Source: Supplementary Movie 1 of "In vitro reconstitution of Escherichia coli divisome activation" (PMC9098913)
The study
The authors put purified E. coli division proteins on glass-supported lipid bilayers and image them by TIRF microscopy, to study how the membrane anchor FtsA, the filament-forming protein FtsZ and the cytoplasmic peptide of FtsN influence one another. There are no cells in the movie.

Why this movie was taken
It belongs to the first experiment, a titration of wild-type FtsA against a constant amount of FtsZ (1.25 µM). Four columns show 0.1, 0.2, 0.4 and 0.8 µM FtsA, left to right. Top row, grey: Alexa488-FtsZ, which forms treadmilling filaments (growing at one end, shrinking at the other). Bottom row, green: Cy5-FtsA in the same column. Brightness reports labelled protein at the membrane; contrast was adjusted for display. The caption gives 2 s per frame; the printed clock runs from 00:00 to 16:26 min over 302 frames, which does not match exactly. Scale bars 5 µm.

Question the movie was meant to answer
How are FtsZ and FtsA each distributed on the membrane over time, and does their overlap depend on the FtsA concentration?

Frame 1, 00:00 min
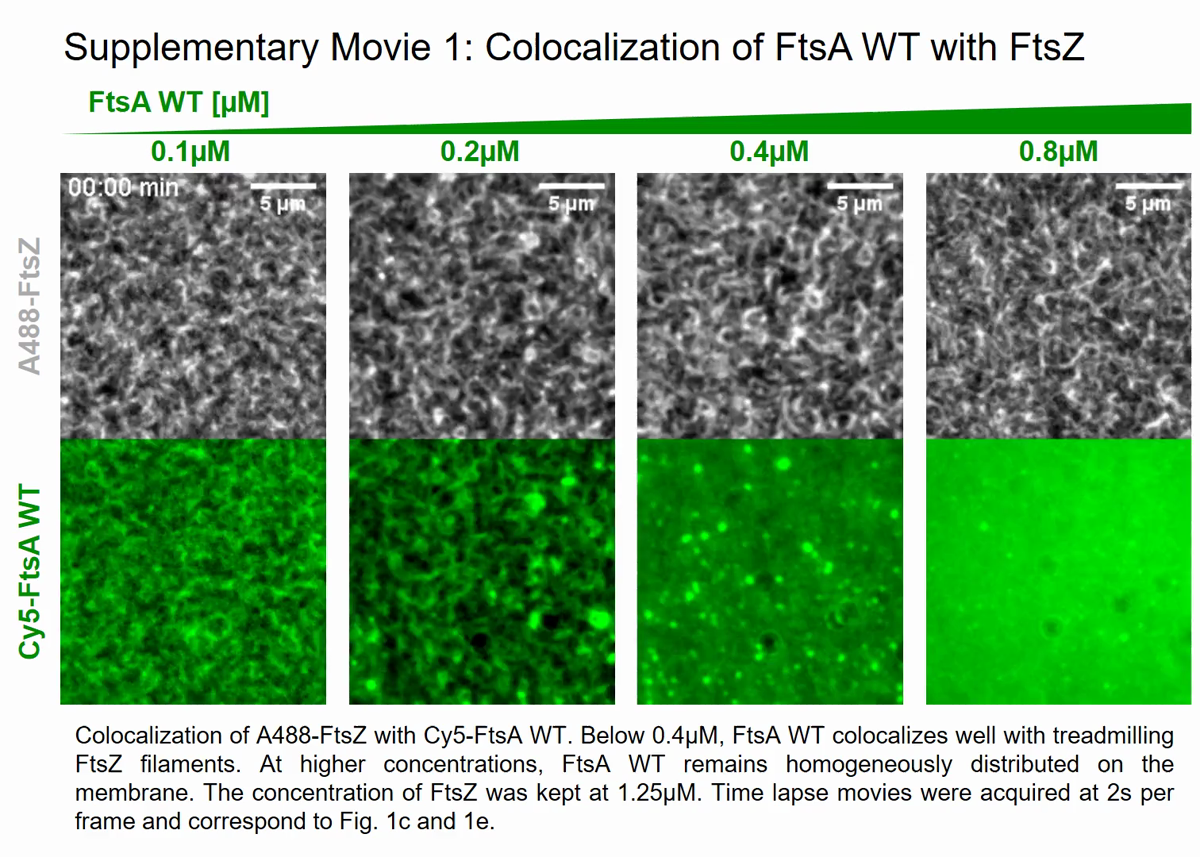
In a dividing E. coli cell, FtsZ, a tubulin relative, polymerises with GTP into filaments that treadmill around the division site. FtsZ cannot bind lipid itself. FtsA, an actin relative, holds it there by gripping FtsZ's C-terminal tail while inserting its own amphipathic helix into the membrane. FtsA also self-associates and, in cells, links the filaments to downstream division proteins such as FtsN. Here only FtsA and FtsZ meet on a supported bilayer, and raising FtsA against constant FtsZ asks whether the anchor follows the filaments or covers the membrane independently.

FtsZ has already assembled at every FtsA concentration, forming dense networks of curved bundles with some small arcs and rings at 0.2 and 0.4 µM, so even 0.1 µM FtsA suffices for recruitment. At 0.1 and 0.2 µM, FtsA has a similar filamentous texture, consistent with most of it being held by FtsZ. At 0.4 µM it is a nearly even layer with bright puncta, perhaps protein clusters or adhering lipid, and at 0.8 µM it is almost uniform although FtsZ remains filamentous. Probably FtsA there exceeds the available FtsZ sites, or self-associates in a way that weakens its enrichment on filaments. One frame cannot show treadmilling, and display scaling prevents comparing amounts between columns.

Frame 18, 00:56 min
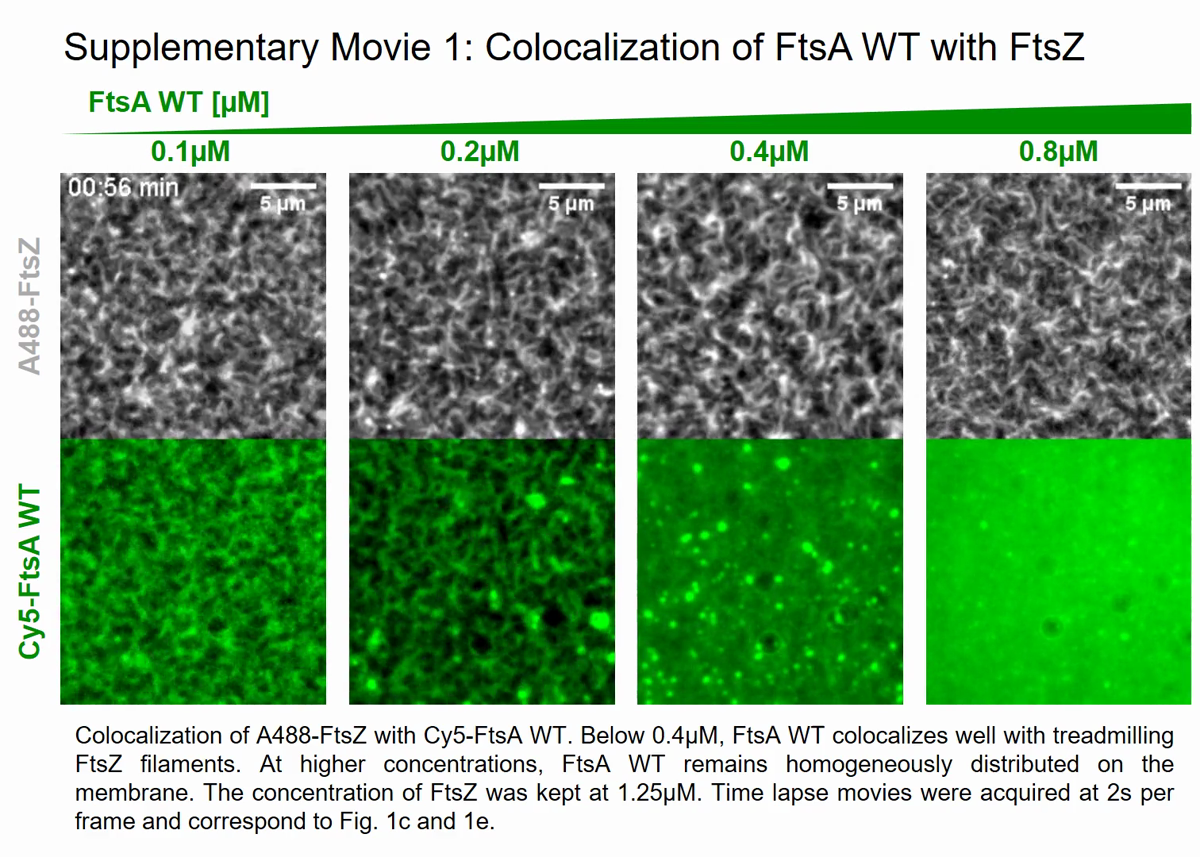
FtsZ keeps rebuilding its network at all four FtsA concentrations while staying dense. Within 56 s most bundles have been replaced by others in new places; at 0.4 µM, a small ring recognisable for roughly the first 20 s then loses its outline. This fits treadmilling, in which GTP-bound subunits join one end and GDP-bound subunits leave the other, though these widely spaced frames do not resolve the direction of individual filaments. At the 30–50 nm/s typical of similar reconstitutions, a filament end would move about 2–3 µm in this time.

At 0.1 and 0.2 µM, FtsA's filamentous pattern rearranges too, so the anchor probably detaches from shrinking regions and binds growing ones. At 0.4 and 0.8 µM, its even layer persists without visibly copying the changing FtsZ pattern. FtsA puncta at 0.2 and 0.4 µM stay fixed, supporting stuck clusters or lipid; one at 0.2 µM overlaps a persistent FtsZ patch, so it probably holds both proteins.

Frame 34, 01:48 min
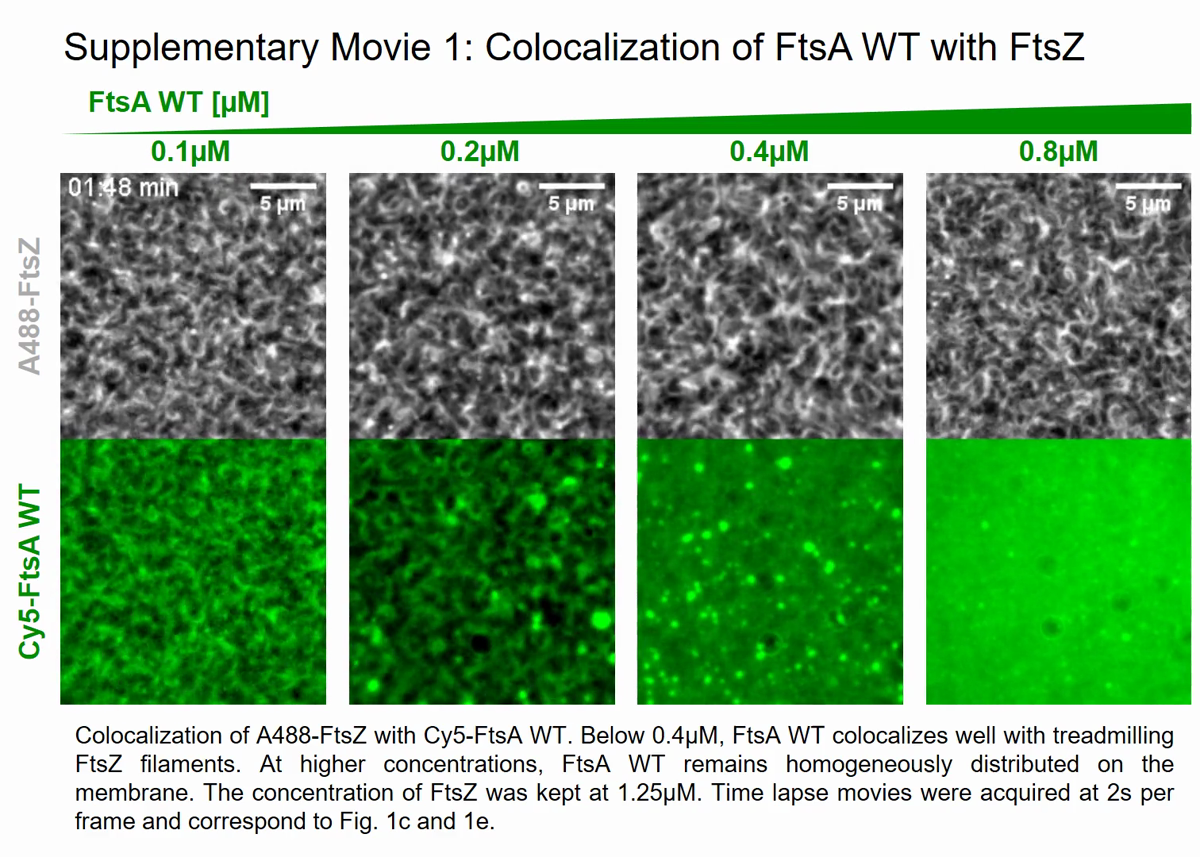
FtsZ keeps turning over at every FtsA concentration, and at the two lowest its network is becoming more evenly spread, with more small arcs and rings. At 0.1 µM the broad bright patches seen at 00:56 have dispersed by about 01:22. At 0.2 µM a small ring, clear by 01:32, keeps its place through 01:48. A ring can outlast its subunits if filaments treadmill around a curved path; FtsZ's intrinsic curvature and its attachment through FtsA probably favour this, but rotation is not resolved here.

FtsA at 0.1 and 0.2 µM still rearranges into a similar fine mesh, whereas its even layer at 0.4 and 0.8 µM remains essentially unchanged above the moving FtsZ, so the difference in overlap is not just a brief starting state. At 0.2 µM the FtsZ patch over the large FtsA punctum is densest around 01:20 and weakens by 01:48, yet it stays clearly denser than the surrounding network while the punctum persists. The site therefore probably holds a changing load of FtsZ, as expected if filaments there keep turning over.

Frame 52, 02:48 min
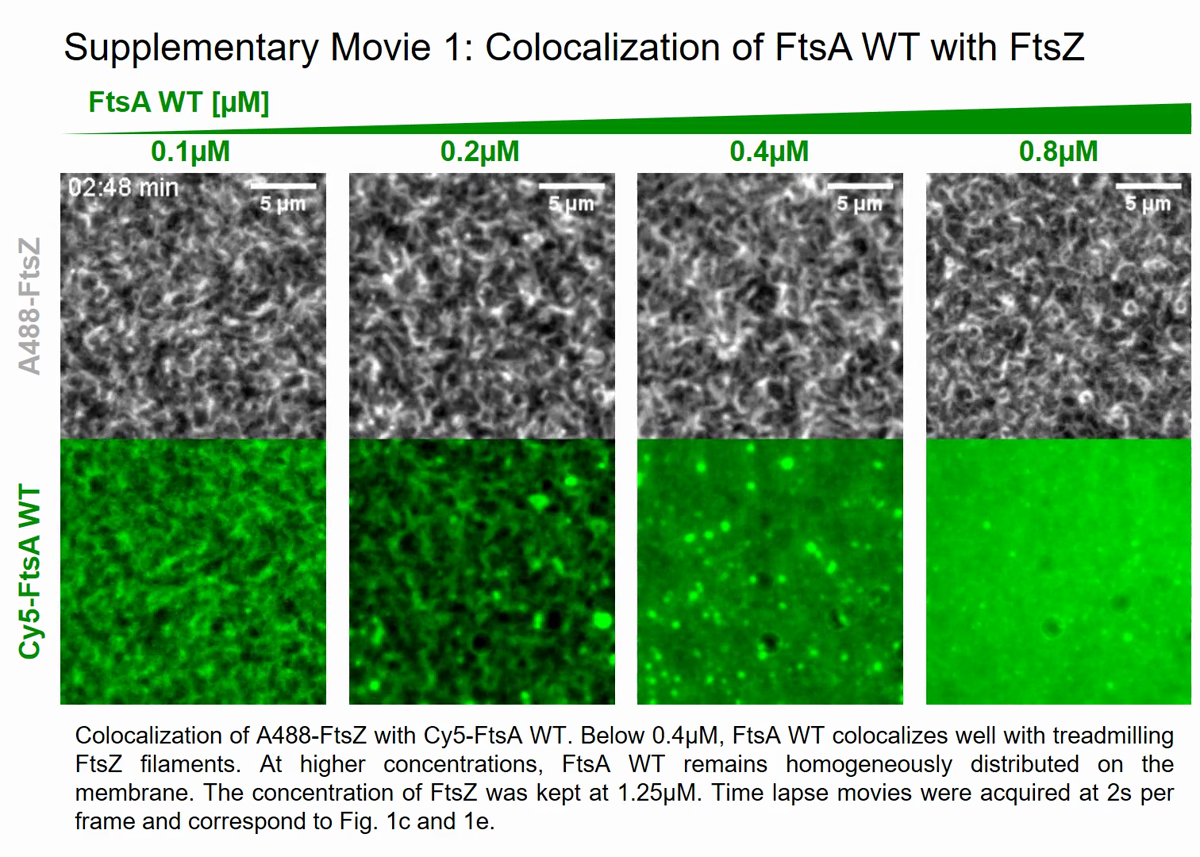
FtsZ now gives a local test of whether FtsA follows it. At 0.4 µM FtsA, FtsZ bundles converge into star-like junctions around 02:00, build dense bright patches between about 02:18 and 02:38, and are loosening again by 02:48. Lateral association probably gathers the filaments while continued subunit loss at their ends takes the patches apart. The FtsA layer rises by only about 4% at the densest FtsZ. A little anchor therefore seems to gather with the filaments, but most of the layer does not; dye leakage could contribute to so faint a signal.

At 0.8 µM, small FtsZ rings become more distinct by 02:48 over an almost featureless FtsA layer. One, about 0.6 µm across, has held its place since about 02:19, and brighter segments travel around it in one sense at roughly 20 nm/s, so treadmilling can be followed here. FtsZ therefore curls without FtsA forming visible rings of its own, consistent with curvature coming largely from FtsZ, with FtsA supplying attachment points.

At 0.1 µM, FtsZ takes on longer, partly aligned streaks, and FtsA adopts a similar streaked texture, strengthening the case that scarce FtsA is distributed by the filaments.

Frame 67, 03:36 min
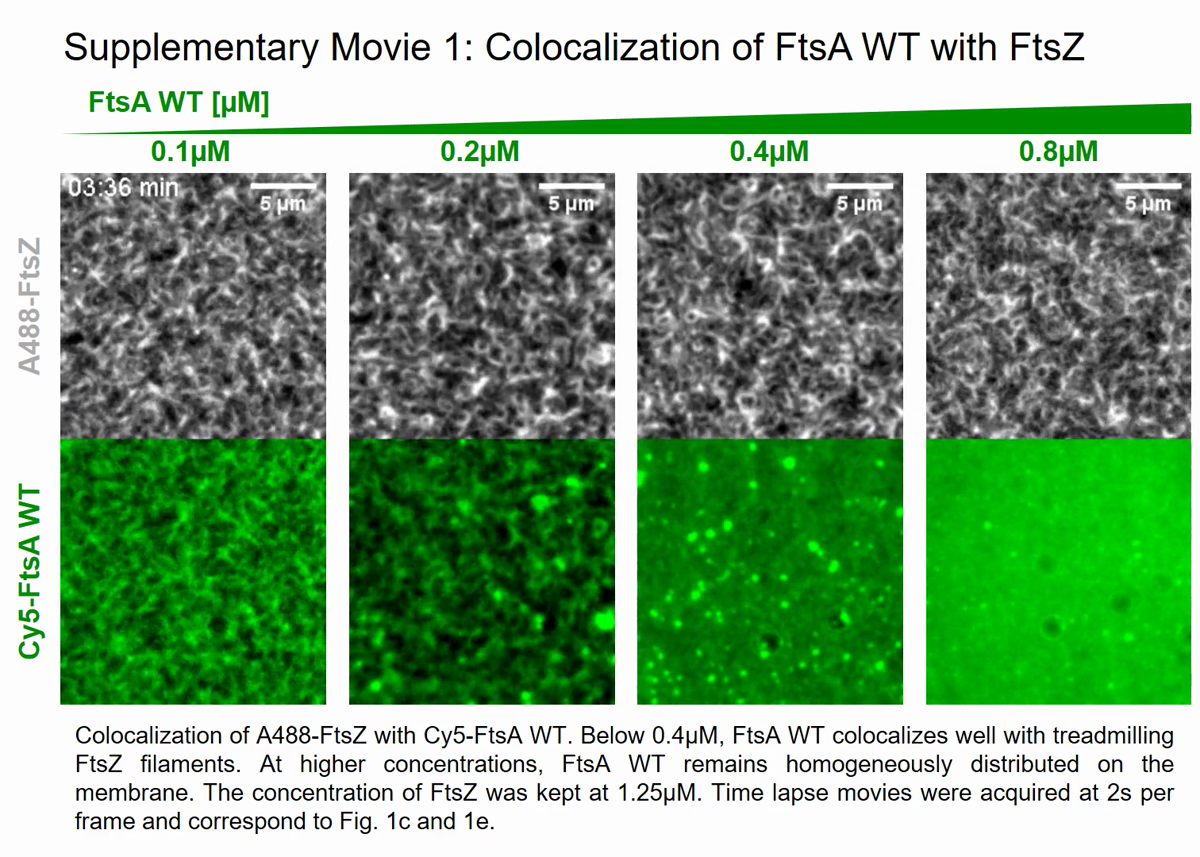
FtsZ is reorganising without visibly gaining density. At 0.4 µM FtsA, the last star-like junction comes apart by about 02:58, and by 03:30 the network contains many small arcs and rings. Filament turnover has probably dissolved the gathered bundles, letting shorter curved filaments close on themselves. The FtsA layer there stays even to the eye. At 0.8 µM the distinct rings give way to a less defined mesh, one of them opening after about 03:18, so ring formation looks reversible and does not simply increase with FtsA.

At 0.1 µM FtsZ loses its aligned streaks for a finer mesh and FtsA loses them too. The two patterns still match place by place, so scarce anchor follows the filaments both ways.

At 0.2 µM, a small FtsZ ring closed by about 03:15 keeps its place through 03:36, and FtsA traces a hollow ring with it, once a constant offset of about 0.5 µm between the two channels is allowed for. Scarce anchor is therefore carried around that closed path. FtsZ over the large FtsA punctum brightens again by about 03:04 and stays dense through 03:36, so the site keeps collecting FtsZ, perhaps through concentrated FtsA, although dye crossover or adhering lipid remain possible.

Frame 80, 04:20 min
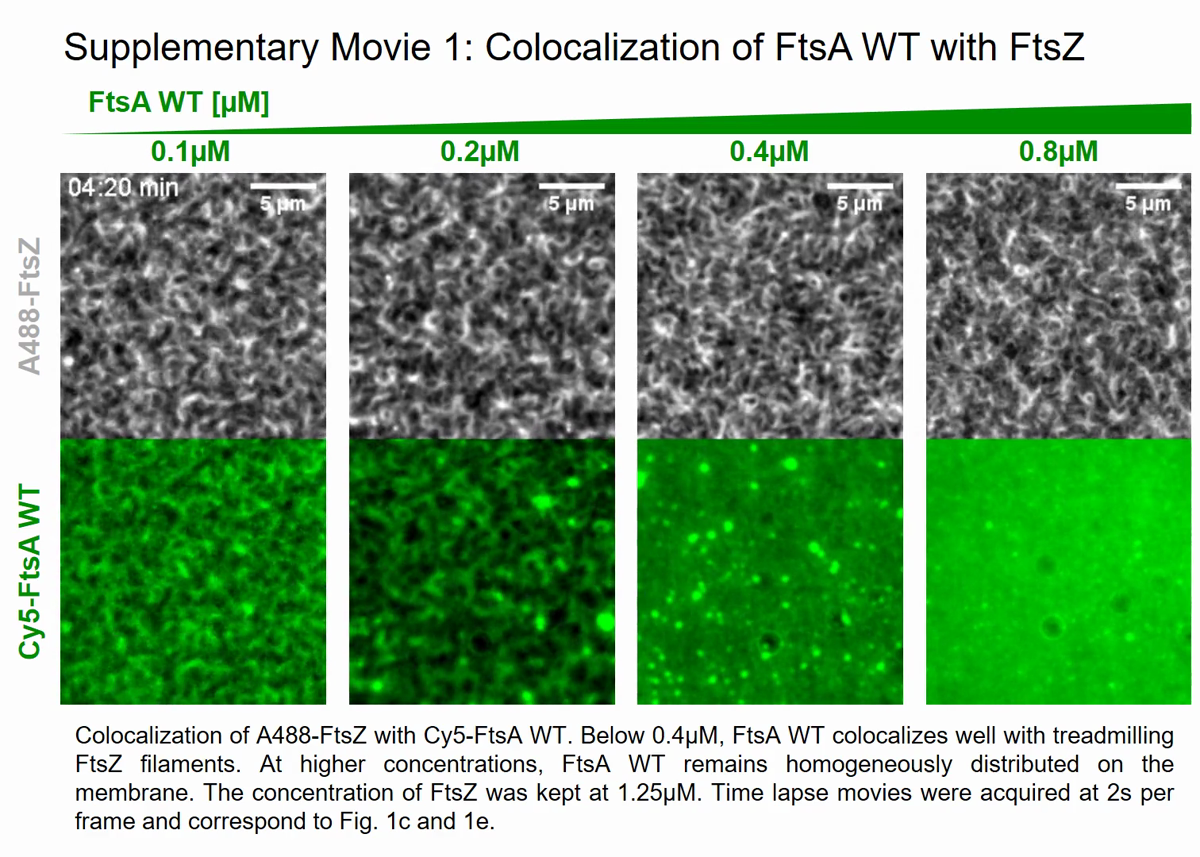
FtsZ continues to remodel at steady density, and its rings prove to have very different lifetimes. At 0.2 µM FtsA, a pair of neighbouring rings present at 03:36 is still recognisable around 03:50 but has lost its outlines by about 04:06, while a curved bundle appears elsewhere and persists to 04:20. In contrast, the ring that closed by 03:15 is flattened but still there at 04:20, with a matching FtsA loop. The overall FtsZ pattern loses half its resemblance to itself in only about 15–20 s, so this ring has outlasted several rounds of filament replacement, probably because subunit addition balances loss around its path. At 0.8 µM a compact FtsZ ring also holds its place from about 03:50, without a visible FtsA ring.

At 0.4 µM, FtsZ's separate arcs and rings give way to a finer, more continuous mesh that fills earlier gaps, yet the FtsA layer stays even to the eye. FtsA at 0.1 and 0.2 µM remains filamentous and keeps rearranging, so the concentration-dependent split in overlap holds past four minutes.

At 0.2 µM, FtsZ over the large FtsA punctum thins again while the punctum persists. Its load there fluctuates, so steady dye crossover is unlikely to be the whole explanation.

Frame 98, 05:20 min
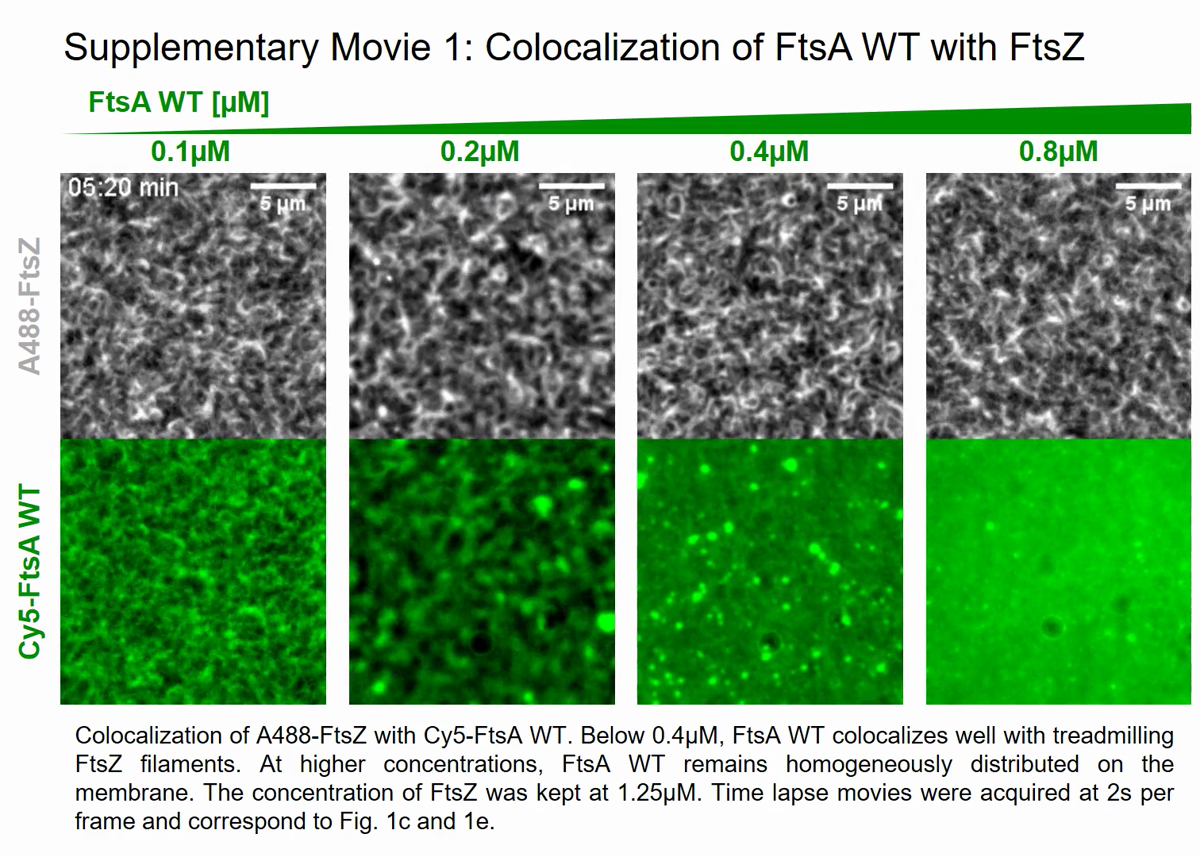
FtsZ keeps individual rings going for over a minute while the network around them is replaced. At 0.8 µM FtsA, the compact ring present since about 03:50 is still closed at 05:20. Brighter segments circle it in one sense at roughly 35 nm/s, close to the 34 nm/s measured for treadmilling FtsZ rings in another reconstitution [PMC5979038], so filaments probably chase one another around a closed path. At 0.4 µM, FtsZ encircles a large fixed FtsA punctum from about 04:27, leaving an FtsZ-free centre. Bulky protein or lipid there probably blocks the membrane and makes filaments run around its rim.

At 0.2 µM, the ring that formed by 03:15 survives in its place, and another small ring visible at 04:50 has a similar one near its place at 05:20. FtsZ looks coarser and FtsA more smeared by 05:20, possibly from focus drift, though FtsA is still unevenly distributed.

At 0.1 µM, short thick arcs give way from about 04:50 to thinner, more closely interwoven filaments, and FtsA takes on the same finer texture. Turnover may be splitting bundles into thinner ones, but better focus would also sharpen both proteins together. FtsA at 0.4 and 0.8 µM otherwise stays even to the eye, so the split in overlap persists beyond five minutes.

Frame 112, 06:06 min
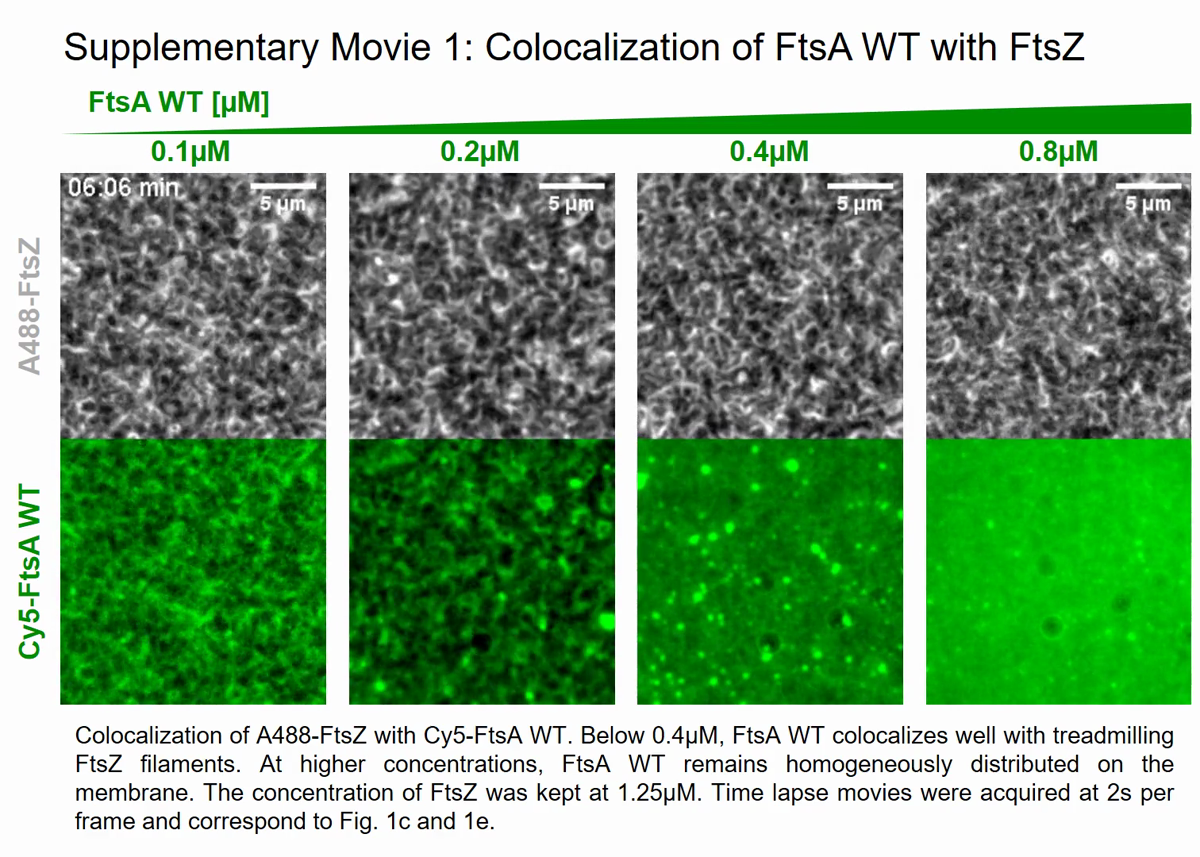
FtsA at 0.2 µM again traces individual FtsZ structures as focus returns. It follows a slanted FtsZ streak around 05:30–05:50 and, by 06:06, small rings at the same places as FtsZ rings, allowing for the constant channel offset. The anchor is therefore distributed along particular filaments, probably by binding FtsZ tails and rebinding as filaments turn over. Both proteins look smeared through 05:48, then sharpen together from about 05:58, so the coarsening at 05:20 was most likely focus drift rather than bundling; the large FtsA punctum also looks smaller once sharp, and FtsZ over it is thinner than before.

At 0.8 µM, FtsZ curls into a compact ring from about 05:26 that is sharply closed by 05:56 and remains at 06:06. Its brighter segments circle at roughly 40 nm/s, as expected for treadmilling, yet FtsA shows no ring at that site. Closed FtsZ paths still do not visibly pattern an abundant anchor. At 0.4 µM, the FtsZ that encircled the large FtsA punctum thins by about 05:53, but the FtsZ-free centre stays, so that punctum probably excludes filaments. Dark spots in the FtsA layer recur at matching positions across columns, so they are probably optical, not FtsA-free membrane.

